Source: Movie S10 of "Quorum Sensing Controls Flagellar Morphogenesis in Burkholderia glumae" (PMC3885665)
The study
The authors ask how temperature and quorum sensing (cell-density signalling) bear on the flagella and movement of this rice-pathogenic bacterium. They compare the wild-type strain BGR1 with quorum-sensing mutants, sampling cells from different regions of the ring formed on 0.3% soft agar swim plates at 28°C or 37°C.

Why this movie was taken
It is one of a set recording individual cells of each strain, region and temperature. This one shows strain BGS9 (qsmR::Ω), which lacks QsmR, a quorum-sensing-dependent transcriptional regulator. Cells were grown on a swim plate at 28°C for about 20 h, taken from the O region (outer edge of the ring), and viewed in LB broth. Phase-contrast microscopy, 40× objective, single grey panel; no fluorescent marker, and flagella are not labelled. Clips are described as 30 s long, but the frame interval of this file is not given. No clock or scale bar is printed.

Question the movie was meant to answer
Do individual qsmR mutant cells from this region move at 28°C, and if so, what kind of paths do they follow?

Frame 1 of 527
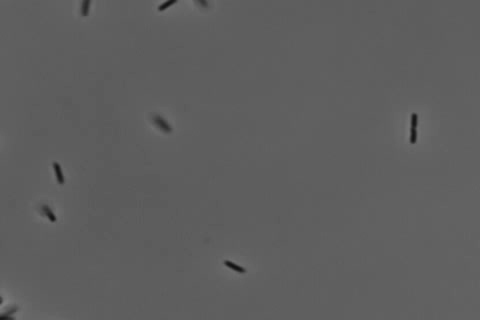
The system is a thin film of LB holding separate *Burkholderia glumae* rods, each a potential swimmer. In this species swimming depends on polar flagella, rotary motors powered by ion flow across the membrane, each turning a helical filament. Earlier work placed flagellar genes under quorum sensing: the signal octanoyl-homoserine lactone binds its receptor TofR, which switches on *qsmR*, and QsmR in turn activates the flagellar master regulator *flhDC*. BGS9 lacks QsmR, so the experiment asks whether cells from the advancing edge of a 28°C swim ring can still build working flagella, and whether they swim straight, turn often or only jiggle by Brownian motion.

The cells look intact and in growth: about ten well-separated, phase-dark rods, one pinched at its middle, so probably a cell nearing division or a pair just divided. They point in different directions with no clustering, so each should move independently of its neighbours. Some are blurred, and one near two neighbours is sharp at one end only, so it is probably tilted through the focal plane; the cells are suspended at different depths rather than all lying flat on the glass. A single frame cannot show motility, and the flagella are invisible here, so displacement over the coming frames must decide.

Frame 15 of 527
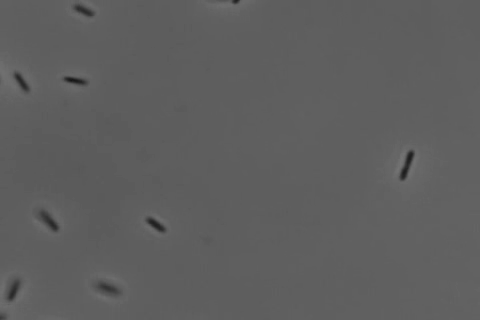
Several BGS9 cells are swimming, so at least part of this population has working flagella without QsmR at 28°C. Three rods that began well apart each advance about four body lengths, mostly along their long axes, as expected when a turning filament drives the body. Brownian motion would not carry a rod that far so steadily. Bulk flow is also unlikely, because a rod at the upper border travels the opposite way and the pinched cell moves more slowly in yet another direction, wobbling as it goes. FlhDC may therefore be switched on by a QsmR-independent route at this temperature, though the movie cannot show gene expression.

Paths differ: one swimmer stays nearly straight, while another bends gradually and comes into focus, so it is also changing depth. The tilted cell hardly travels; it turns nearly end-on, then flattens again, probably from slow reorientation or a brief attachment.

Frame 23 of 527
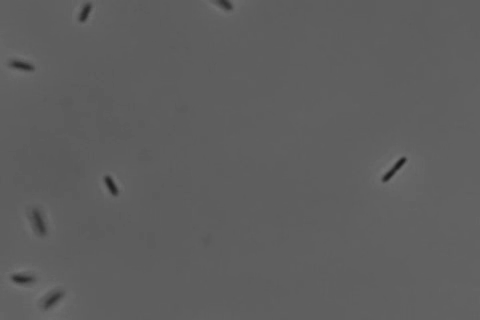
The BGS9 cells keep swimming, and their paths divide into sustained runs and turning nearly on the spot. Three rods each advance about two body lengths or more along their long axes, while another swims out of the field. None reverses or stops, so each motor probably keeps driving in one sense through this interval.

The runs curve, and not the same way: the central swimmer bends clockwise, while the blurred one below it bends counterclockwise, swinging its axis as it goes. In other flagellated bacteria, drag from a nearby surface bends paths, and the sense depends on which surface is near and whether the filament pushes or pulls; that could apply here.

The upper rod stays in place, but its axis swings back and forth, then steepens, suggesting a wobbling or loosely attached cell. The pinched cell moves less than a body length while rotating, which Brownian motion or weak propulsion could explain. Motility without QsmR is therefore uneven between cells.

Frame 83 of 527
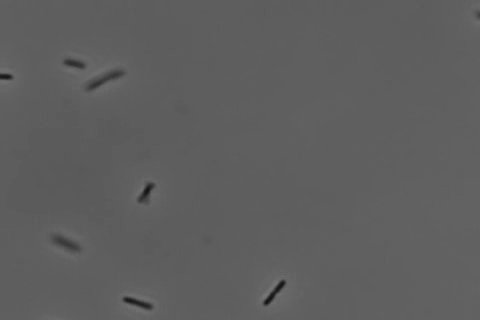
BGS9 cells keep swimming, and several show that motility without QsmR is active but intermittent. The pinched cell now travels about five body lengths, its path following its axis, so it is propelled; after an early burst it slows to about half its pace, perhaps from falling motor output or drag near the glass. The tilted cell swings almost in place until about frame 68, then sets off and covers two body lengths, still blurred. It was therefore not permanently attached, and its motor can start or find a direction late.

The central swimmer continues its clockwise arc and leaves. A much longer rod with a slight mid-cell kink runs straight for about three body lengths. It is probably close to division, so division need not halt propulsion.

Another rod runs about four body lengths, foreshortens near frame 62, slips back by less than one, then leaves on a course some 50° counterclockwise of the first. A brief motor switch could do this, but foreshortening hides which end leads. The short upper rod makes its own run of about two body lengths near frames 25–35, then mostly rocks, stands end-on at frame 49 and flattens again.

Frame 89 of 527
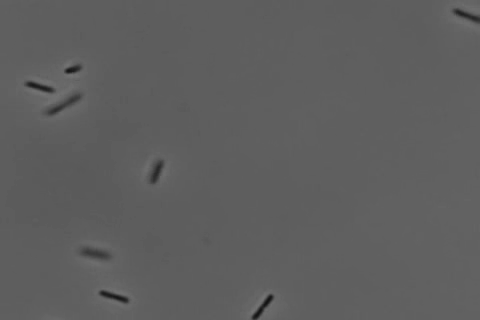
BGS9 cells keep running, and the central rod shows how a rotating flagellum can shake the body while still propelling it. This rod advances about one body length along its mean axis while the axis swings between oblique and near-upright from one frame to the next. The swimming body must counter-rotate against its filament, and a filament set off the body's axis would make it precess like this. This supports the earlier wobble reading, though the frame rate may undersample the swing.

The long rod again runs along its axis, while a shorter cell enters and swims the opposite way toward it, so flow is not carrying them. If 527 frames span the stated 30 s, these runs are roughly 2.5–3.5 body lengths per second. I see no clear reversals.

The short rod beside them rocks, foreshortens and flattens with almost no net travel. It is probably loosely tethered or propelled too weakly; wobble alone does not ensure progress.

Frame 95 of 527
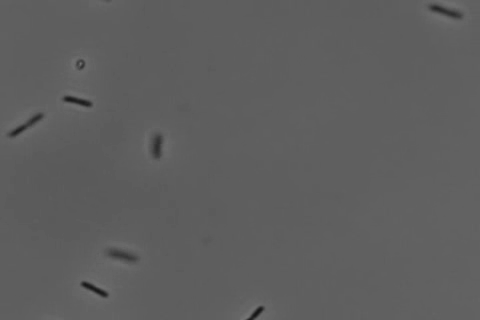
BGS9 cells keep running without visible reversals, and two swim past each other in opposite directions with neither stopping nor turning back. The long rod covers about one body length and the shorter cell almost one and a half, so each is driven by its own motor rather than by flow. Two rods lower down likewise travel in opposing directions, more slowly.

While running, the long rod's trailing half bends, straightens and bends again. A fixed kink turning as the body counter-rotates could look like this, as could a flexible hinge at a forming septum. The visible mid-cell narrowing fits a dividing cell either way.

The central rod again advances about one body length while its axis swings to both sides of its heading, so precession persists without stopping propulsion. The short rod tips end-on and stays there with little sideways drift. It is probably held by one pole or pointing along the optical axis, so any swimming in depth would be missed.

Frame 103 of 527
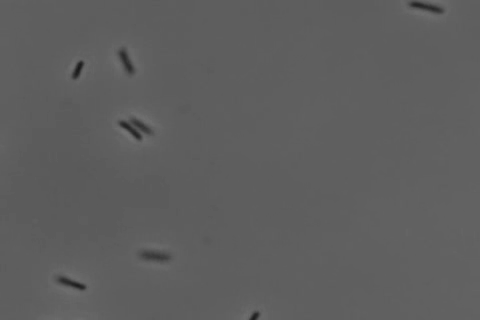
BGS9 cells keep running without visible reversals, and when two swimmers meet, neither visibly stops or recoils. The shorter cell advances about two body lengths on a clockwise-bending path until it lies beside the precessing central rod, which is moving the opposite way. The shorter cell is sharp and the central rod blurred, so they are probably passing at different depths; their parallel alignment may be momentary, since the central rod's axis has been swinging throughout.

A newcomer runs in from the upper border along its axis for roughly two body lengths, while the long rod swims out of the field. The two lower cells still travel in opposite directions, each about one body length, whereas the rod in the upper corner covers only about half, so propulsion remains uneven.

The short rod tips back from end-on and swings its axis with little net travel. This favours loose tethering or weak, poorly directed propulsion over sustained swimming in depth, although Brownian rotation could contribute.

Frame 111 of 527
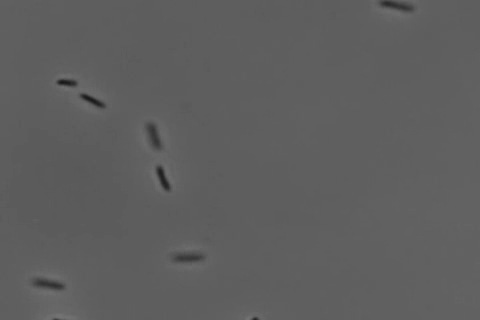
The two BGS9 cells that lay side by side separate and swim on, so their alignment was a momentary pass rather than adhesion. Each covers about two body lengths in its original direction; the shorter cell keeps bending clockwise. The formerly precessing rod comes into focus and swings less, perhaps because it has settled near a surface that damps its wobble. The newcomer runs nearly three body lengths the opposite way and blurs, so it is also changing depth.

The short rod now turns steadily clockwise through about 70° while moving nearly one body length, roughly along its swinging axis. This weakens the fixed-tether reading: slow propulsion on a tight arc fits better, although flow from the approaching swimmer could add to the turn.

Lower down, one blurred rod rocks to both sides as it advances, so precession is not peculiar to one cell. No tracked runner visibly reverses, and motility without QsmR persists at unequal speeds.

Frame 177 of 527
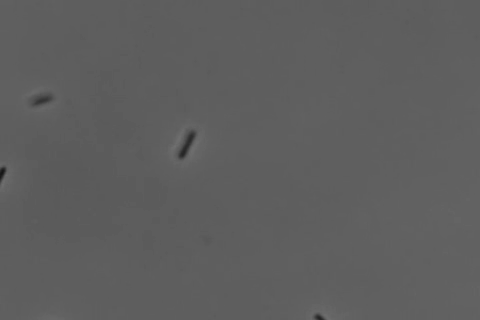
BGS9 cells sustain long runs without QsmR, and one now reverses its drive and then restores it. The blurred lower swimmer runs toward the bottom border, swings its axis by about 30° near frame 145, then backs up about one and a half body lengths by frame 153 with its former rear end leading, sharpening as it changes depth. It then runs downward again and leaves. The cell stays in view and never turns end over end, so the motor most likely switched direction twice. In Pseudomonas putida, which also carries polar flagella, cells alternate pushing and pulling in this way (PMC5711944).

The rod near the upper border instead covers about eight body lengths on a smooth arc, its heading swinging counterclockwise by some 70° and its pace easing by about a third; steady drive bent by drag near a surface would fit. Two central swimmers also run on diverging arcs and leave the field, so the thinner population reflects cells swimming away, not stopping.

The short rod tips end-on, then flattens and blurs while wandering more than a body length. This rules out a fixed tether and suggests weak, three-dimensional swimming, although Brownian rotation may help reorient it.

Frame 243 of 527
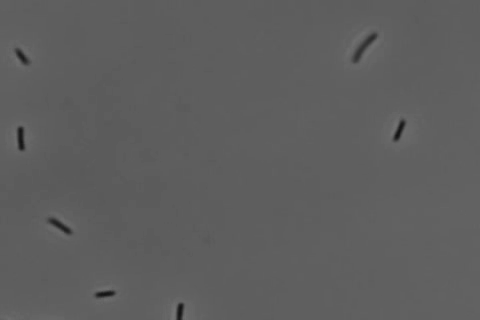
BGS9 cells keep propelling themselves in differing directions, fresh swimmers replace those that leave, and a second cell reverses. Near the upper border a blurred rod swims up until its front passes the border, then returns sharp and runs back down at roughly three times the central rod's pace. Its rear end stays in view throughout and becomes the leading end, so it backed out without turning round, as a motor switch would make it do.

The central rod descends about five body lengths, slowing over the second half as its axis swings to either side of its heading. Another rod runs the opposite way for more than seven body lengths, blurring and then sharpening, so flow cannot explain both.

A long, curved cell enters near the upper border and turns clockwise by well over 90° while advancing little more than its own length. The bend stays on one side, so its shape probably steers or rolls it; incomplete separation after division could produce such a body.

A swimmer runs up against the short rod, stalls beside it for several frames, then moves on along a new heading. The short rod shifts nearly two body lengths during the encounter, by its own burst or a hydrodynamic push, and then leaves across the left border.

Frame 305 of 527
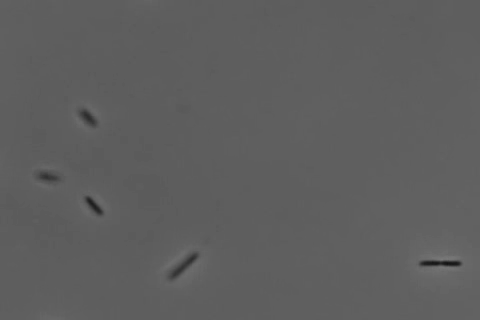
BGS9 cells can recover a sustained run after turning nearly in place, as the long cell near the upper border now shows. It first barely shifts, then accelerates and travels about seven body lengths on a clockwise-bending path. Its body looks curved, then slightly S-shaped, then nearly straight, so my earlier one-sided bend was incomplete: it probably rolls or flexes, and its shape does not prevent propulsion.

A blurred rod turns counterclockwise through roughly 160° over about twelve body lengths at nearly steady speed. Its smooth arc favours continuous motor drive over a reversal. The different focus and opposite turning of these two cells would fit swimming near opposite glass surfaces, but their depths are unknown. Another rod covers a similar distance almost straight and leaves.

Reversal is not rare, however. A rod that had been running inward along the lower border now backs out for about two body lengths, its former rear end leading. A constricted pair, probably a cell close to separation, swims in from the right border by about its own length, and in the last three frames its axis swings and it begins to move back the way it came.

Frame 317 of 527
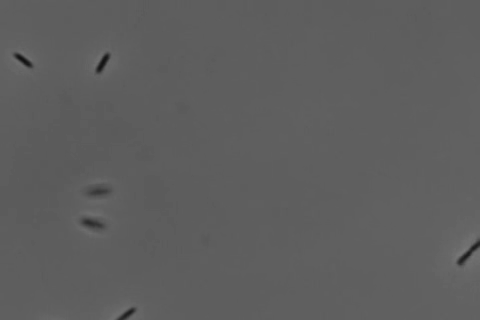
BGS9 cells show full runs alongside stalled or barely advancing cells, so without QsmR drive is uneven between cells and over time within one. Near the left border, a blurred rod hardly shifts while its axis tilts, then runs about two body lengths, its path following the axis as it turns counterclockwise. A pause in motor drive could do this, as could reorienting from swimming in depth; this cell does not reverse. The rod beneath it blurs and slows over less than one body length, probably tilting or only weakly driven.

Meanwhile, one rod sharpens over a nearly straight run of almost four body lengths, a newcomer runs about three in another direction, and the long rod leaves along its axis, so division-length bodies still swim well.

The pinched pair swings through about 60°, foreshortens and partly swings back while retreating by nearly its own length toward the border it came from, with its former rear end leading. It never turns end over end, so this is a reversal, slow and wobbling, perhaps with flexing at the septum. A cell about to separate can therefore still switch its direction of drive.

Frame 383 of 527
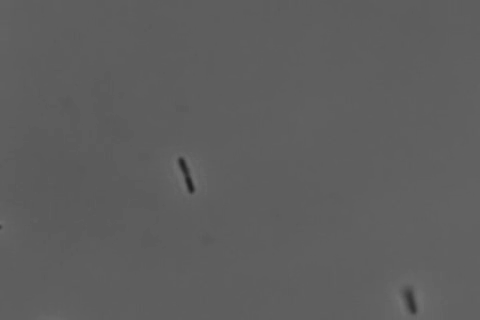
BGS9 cells differ sharply in drive, and a single cell can change gear. The upper of the two blurred rods, which had earlier hardly shifted, now sustains a smooth counterclockwise arc of about 160° over roughly twelve body lengths and leaves. Its earlier lull was therefore temporary, and its motor still drives strongly. The rod beneath it makes a much tighter counterclockwise turn, advancing only about three body lengths up to frame 361 as its axis follows its path, so it is propelled, if weakly. It then speeds up about threefold and runs out across the left border. Stronger motor drive could do this, as could leaving a surface or a tilted posture that had held it back.

Another rod runs almost straight out of the field. A long cell enters from above, bends clockwise over roughly five of its own lengths, and sharpens to show a mid-cell constriction, so division again does not stop swimming. Opposite turning in blurred and sharp cells fits swimming near different surfaces, but depth remains unmeasured. No reversal is evident.

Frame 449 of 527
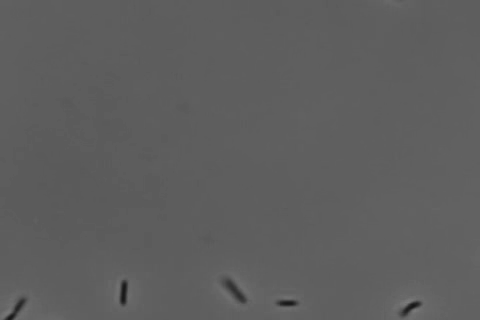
The dividing BGS9 cell stalls, reorients and reverses without QsmR. After its clockwise entry, its leading end swings counterclockwise by about 80° between frames 388 and 392, and the cell then hardly moves for some fifteen frames while rocking, one half blurring as it tilts in depth. It then runs about five of its own lengths toward the lower left corner on a counterclockwise arc. Followed from frame to frame, the end that led before the stall trails afterwards. The flip in curvature fits a switch in motor rotation: in Helicobacter pylori near a surface, cells circle clockwise when pushed by their polar flagella and counterclockwise when pulled (PMC7834020). A move toward the opposite glass could add to it, since depth is unmeasured.

Another rod enters from above and covers about twelve body lengths at a nearly steady pace, blurring and sharpening as its depth changes. By contrast, the lower rod wanders roughly a body length one way and back while turning, tipping and appearing bent; its drive is weak or poorly directed.

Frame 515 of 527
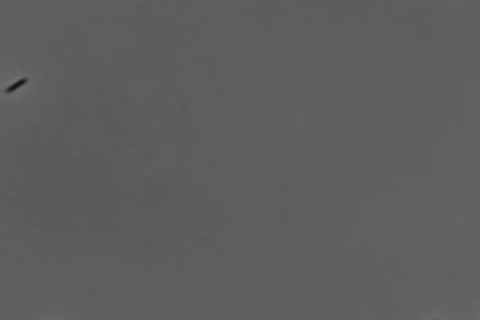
BGS9 cells now empty the field by swimming out of it, which suggests that few cells here are truly immobile or stuck to the glass without QsmR. Five rods lie along the lower border at first, yet by frame 504 none is in view. Sinking or rising out of focus may hide some, but a largely non-motile group would be expected to leave cells behind.

The long rod gives the clearest exit. It sharpens and covers about nine body lengths toward the left border at a nearly constant pace, bending only slightly counterclockwise. This fits steady motor drive with little wobble.

A blurred rod enters beside the left border, turns clockwise and leaves. This weakens my earlier pairing of blur with counterclockwise turning, so focus alone does not show which surface bends a path. The last rod appears at that border at a different angle and looks shorter than the long swimmer; it is probably another cell. No reversal is evident.

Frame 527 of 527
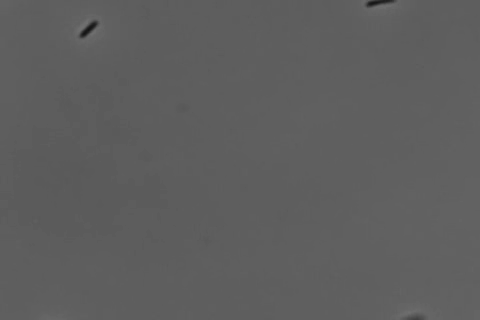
BGS9 cells swim back into the field, so its emptying was a passing exchange of swimmers, and the movie ends with motility without QsmR intact. The rod at the left border runs inward for almost four body lengths with its axis along its path. It wobbles little and bends slightly counterclockwise at the end, as expected from steady flagellar drive. Its inward course supports a newcomer, though the long swimmer could have turned back outside the view. Another rod slides in from the upper border, heading roughly the opposite way, so flow cannot carry both; a blurred cell just edges in from below.

Taken together, cells from this ring edge at 28°C are mostly motile, in straight or smoothly curving runs of unequal speed, and several back up with their former rear end leading. QsmR is therefore not essential here for working flagella or for reversing them, probably because another input supports flagellar expression. Edge sampling may favour the best swimmers, so reduced performance across the whole ring cannot be excluded.

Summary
*Burkholderia glumae* swims by turning polar flagella, and earlier work placed their genes under quorum sensing through TofR, QsmR and FlhDC. BGS9 lacks QsmR, yet its cells swam throughout. Times assume the 527 frames span the stated 30 s.

By frame 15 (about 0.8 s), three rods had advanced some four body lengths along their axes while another went the opposite way, so flow was not carrying them. A tilted cell that had swung in place began running near frame 68 (4 s). Around frames 83–111 (5–6 s), some cells wobbled as they ran, probably because the body counter-rotates against an off-axis filament, while a short rod mostly tipped and turned. Long smooth arcs followed, about eight body lengths by frame 177 (10 s) and twelve by frame 305 (17 s). Five cells backed up with their former rear end leading, near frames 145 (8 s), 222 (13 s), 240 (14 s), 303 (17 s) and 389–406 (22–23 s). Swimmers left the field empty by frame 504 (29 s), and others entered by the end.

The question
Yes: individual *qsmR* mutant cells from the outer edge move at 28°C, and the movie shows this clearly. Oppositely directed runs along the cell axis exclude drift and Brownian motion (frames 1–15, 89–111). Companion clips of the same strain from the inner region or at 37°C (Movies S11, S12) show what passive motion looks like: nearly all cells only jiggle and drift. Paths here are mostly straight or smoothly curving runs (frames 111–177, 243–383), broken by tight turns, wobble, brief stalls and reversals. The same mutant also forms pellicles at 28°C, which swimming-defective mutants cannot (PMC6978641), which fits working flagella.

The path types are only partly answered, because cells change depth and leave the field. This clip cannot show flagella or gene expression. Tracked cells here cover a median of about 0.16 body length per frame against 0.28 in the wild-type clip (Movie S1), with overlapping ranges. If the frame intervals match, the mutant may be slower, but one clip each cannot settle it, and edge sampling may favour good swimmers.

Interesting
1. Cells close to division swim well: constricted rods ran several body lengths (frames 83, 383, 449), and two reversed (frames 303–317, 389–406). Motor drive may continue through septation, perhaps with flagella at both poles. I am confident about the swimming, not the flagellar arrangement. Flagellar and membrane staining during high-speed imaging could test this.

2. Drive is uneven between cells and within one: strong runners share the field with a short rod that barely progressed (frames 89–111), one rod stalled before a long arc (frames 305–362), and another turned tightly and then sped up threefold (frames 317–382). Flagellar number or motor output may vary without QsmR. I am moderately sure, since tilting can mimic a stall. Three-dimensional tracking with flagellar staining, alongside wild type, would help.

3. Reversals occur without QsmR, and the dividing cell changed from clockwise to counterclockwise as it reversed (frames 383–449). This is what a motor switch near one surface should do, as in *Helicobacter pylori* (PMC7834020), though a change of depth could also flip curvature. I am sure that cells backed up but not of the motor's sense. Tracking depth with a labelled pole, and comparing a chemotaxis mutant, could separate the causes.

